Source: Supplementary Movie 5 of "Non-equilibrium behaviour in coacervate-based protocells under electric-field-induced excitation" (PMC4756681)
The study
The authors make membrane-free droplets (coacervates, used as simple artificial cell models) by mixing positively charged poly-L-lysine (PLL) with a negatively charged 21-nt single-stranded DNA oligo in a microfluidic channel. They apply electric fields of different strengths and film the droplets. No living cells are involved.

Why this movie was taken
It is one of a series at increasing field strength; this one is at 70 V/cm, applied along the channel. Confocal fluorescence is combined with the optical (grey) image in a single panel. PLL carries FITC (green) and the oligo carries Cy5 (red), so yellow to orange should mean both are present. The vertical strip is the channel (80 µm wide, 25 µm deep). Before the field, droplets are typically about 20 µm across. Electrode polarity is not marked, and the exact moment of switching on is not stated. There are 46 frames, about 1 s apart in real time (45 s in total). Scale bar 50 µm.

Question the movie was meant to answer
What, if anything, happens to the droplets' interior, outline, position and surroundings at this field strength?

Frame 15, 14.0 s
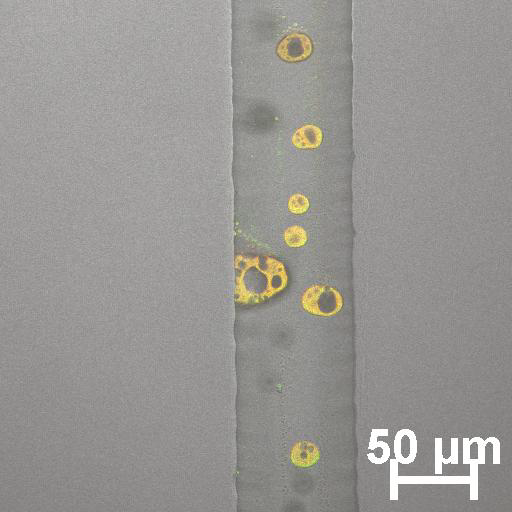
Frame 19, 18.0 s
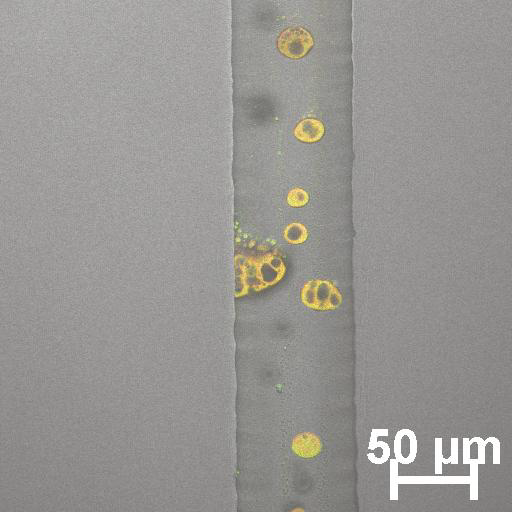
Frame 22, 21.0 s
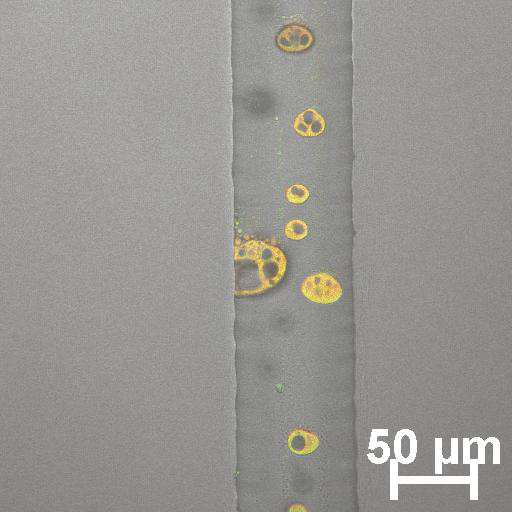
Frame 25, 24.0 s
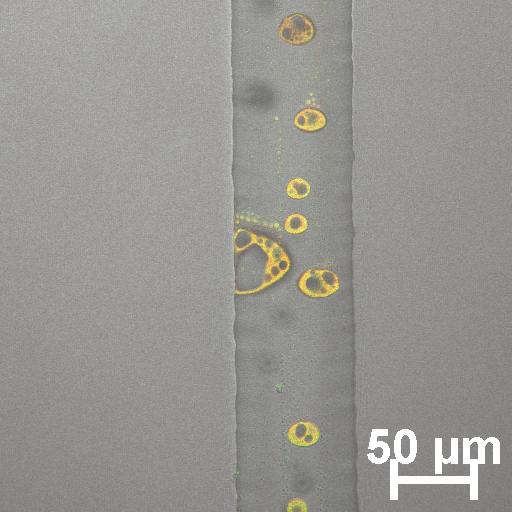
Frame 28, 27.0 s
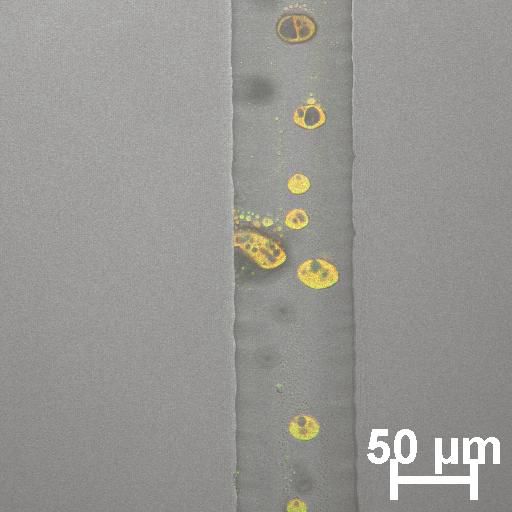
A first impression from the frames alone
Polymer condenses in a stand-off arc ahead of the droplet: oligo-containing bodies nearest, PLL-rich bodies farther out, like a counter-migration front. Seen: specks and beads repeatedly form an arc that follows the leading face but is separated from it by a gap (14-19 s, 23-29 s, 32 s). Around 23 s it is a faint, nearly continuous line. By 24-25 s it is a single file of beads, which then enlarge. Nearer bodies look richer in oligo, farther ones in PLL. The trailing-side breach at 25 s left only a few specks, so breaching alone does not make the band. Inference: the notes found this at odds with oligo being displaced forward inside droplets. One scheme reconciles them. Oligo leaks forward from the leading face, while PLL leaked from droplets farther ahead drifts back toward it. They meet and condense on a line, oligo-rich on the oligo source side and PLL-rich on the far side. Free droplets would then exchange polymer through the dilute phase under field.

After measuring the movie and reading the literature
Bead arcs form ahead of field-driven protocell droplets
In a strong electric field a polymer droplet repeatedly gains a row of small polymer beads a few micrometres ahead of its leading side and then runs over them; the authors already show and explain these beads as ejected material, and the film cannot settle whether they are shot out or condense in place.

When a DNA-polylysine droplet sits in a 70 V/cm field, a curved row of small beads appears ahead of its leading side, separated by a gap. This is real. The signal climbs about 8-20 pixels ahead of the wall droplet while the nearest few pixels stay dim, and beads outnumber those behind (9.9 vs 0.5 per frame in frames 14-21). At least two other droplets show cathode-side beads by eye. Arcs recur in 2 of 5 other movies opened, at 50 and 100 V/cm, and were not seen at 30 or 40 V/cm. The three high-field films follow the same droplets, so this is one preparation. The 10 V/cm film was not viewed.

The first row in this movie was there before vacuoles started, left from the 50 V/cm run. Three new rows follow. Once visible, 11 of 16 trackable beads drift less than half a pixel per frame while the droplet advances 2.5, but 5 move faster and half of all tracks were too short to judge.

The colour order is real on average: red-to-green ratio falls from 1.03 near the face to 0.78 far away in frames 14-21. Fixed beads and a compression simulation show bleed is too small to explain it, and the authors' fluorescence-only image shows it. It is not strict: green beads also sit near the face, and the order nearly vanishes late at 100 V/cm.

The proposed cause is not supported. The negative electrode is at the top, so PLL should be pulled forward and oligo backward, the reverse of the scheme, and electro-osmosis was suppressed. The charge-correct mirror would naively put PLL-rich beads nearest, also not the average pattern. Nothing here tests exchange between droplets.

Whether beads condense in place or are ejected is open. Two of four rows start as a faint line before any visible vacuole breach (frame 15 vs 17, 23 vs 26), which favours condensation. The other two, including the 50 V/cm row, appear with the forward breach, which favours the authors' ejection account. I put condensation, at least in part, at 40% and ejection at 35%; out-of-plane shedding is the rest of note.

The paper already reports the main thing: it arrows this arc, says beads are released along the field and taken up again, and measures them as about 40% richer in PLL. What it does not describe is detail. Gel-based coacervate banding is the nearest other result opened. Faster three-dimensional imaging of one isolated droplet with polarity reversal would decide it.

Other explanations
(1) Authors' account: coacervate microparticles ejected in contraction, later re-sequestered, about 35%. For: 2 of 4 rows coincide with a forward breach; PLL enrichment; re-engulfment. Against: 2 of 4 rows precede the visible breach; gap stays dim.
(2) Out-of-plane shedding that enters the focal plane ahead, about 18%. For: hemispherical droplets in a 25 um deep channel, dark halo. Against: a thin line brightening over a few frames. Not testable with one plane.
(3) First reader's scheme, oligo forward and PLL back from droplets ahead, about 4%. Against: wrong electrophoretic sign for both polymers under the stated polarity; PVP coating was used to minimise electro-osmosis. No in-focus droplet lies directly ahead of the left part of the arc in view. The charge-correct mirror would naively put PLL-rich beads nearest, opposite to the average order.
(4) Codec or focus artefact for the arc, <3%: present in the authors' fluorescence-only images. As sole cause of the colour order, <5%: Supplementary Fig. 2c shows it without the grey image.

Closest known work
Nearest: PMC4756681 (source, opened): same arcs, direction, PLL enrichment, re-uptake. Left as new: only undescribed detail (stand-off, mostly stationary beads, 2 of 4 rows before the visible breach, within-arc colour order that its own Supplementary Fig. 2c displays). PMC9824353 (opened, passages): Liesegang-type bands of polyelectrolyte coacervate in gel by reaction-diffusion; no droplet source or moving droplet. PMC9372540 (opened, passages): stabilised coacervate droplets moved by fields; no arc in passages read. PMC13616953 (abstract only): electrically driven coacervate formation at an electrode. Yin 2018 Soft Matter (c8sm01168k), cited in PMC9372540, is the likeliest follow-up; not found by search and not read.

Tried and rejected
'All rows precede breach': rejected, 2 of 4 do not. 'Beads never move': narrowed to 11 of 16 long tracks; half of all tracks were too short to judge. Codec bleed as cause of colour order: fixed beads and simulation say not sufficient. Lengthwise colour gradient: droplets higher in frame are more orange, opposite to the arc's greener far side. Arc as new at f13: one row predates vacuoles. Strict red-near, green-far rule: fails in the nearest bin of f23-31, at f30-31, and is weak at 100 V/cm f14-33 (rho -0.10, -0.03). Automatic bead count as a negative control at 30-40 V/cm: not clean, since it also picks up noise and specks. Strict periodicity: only three new rows.

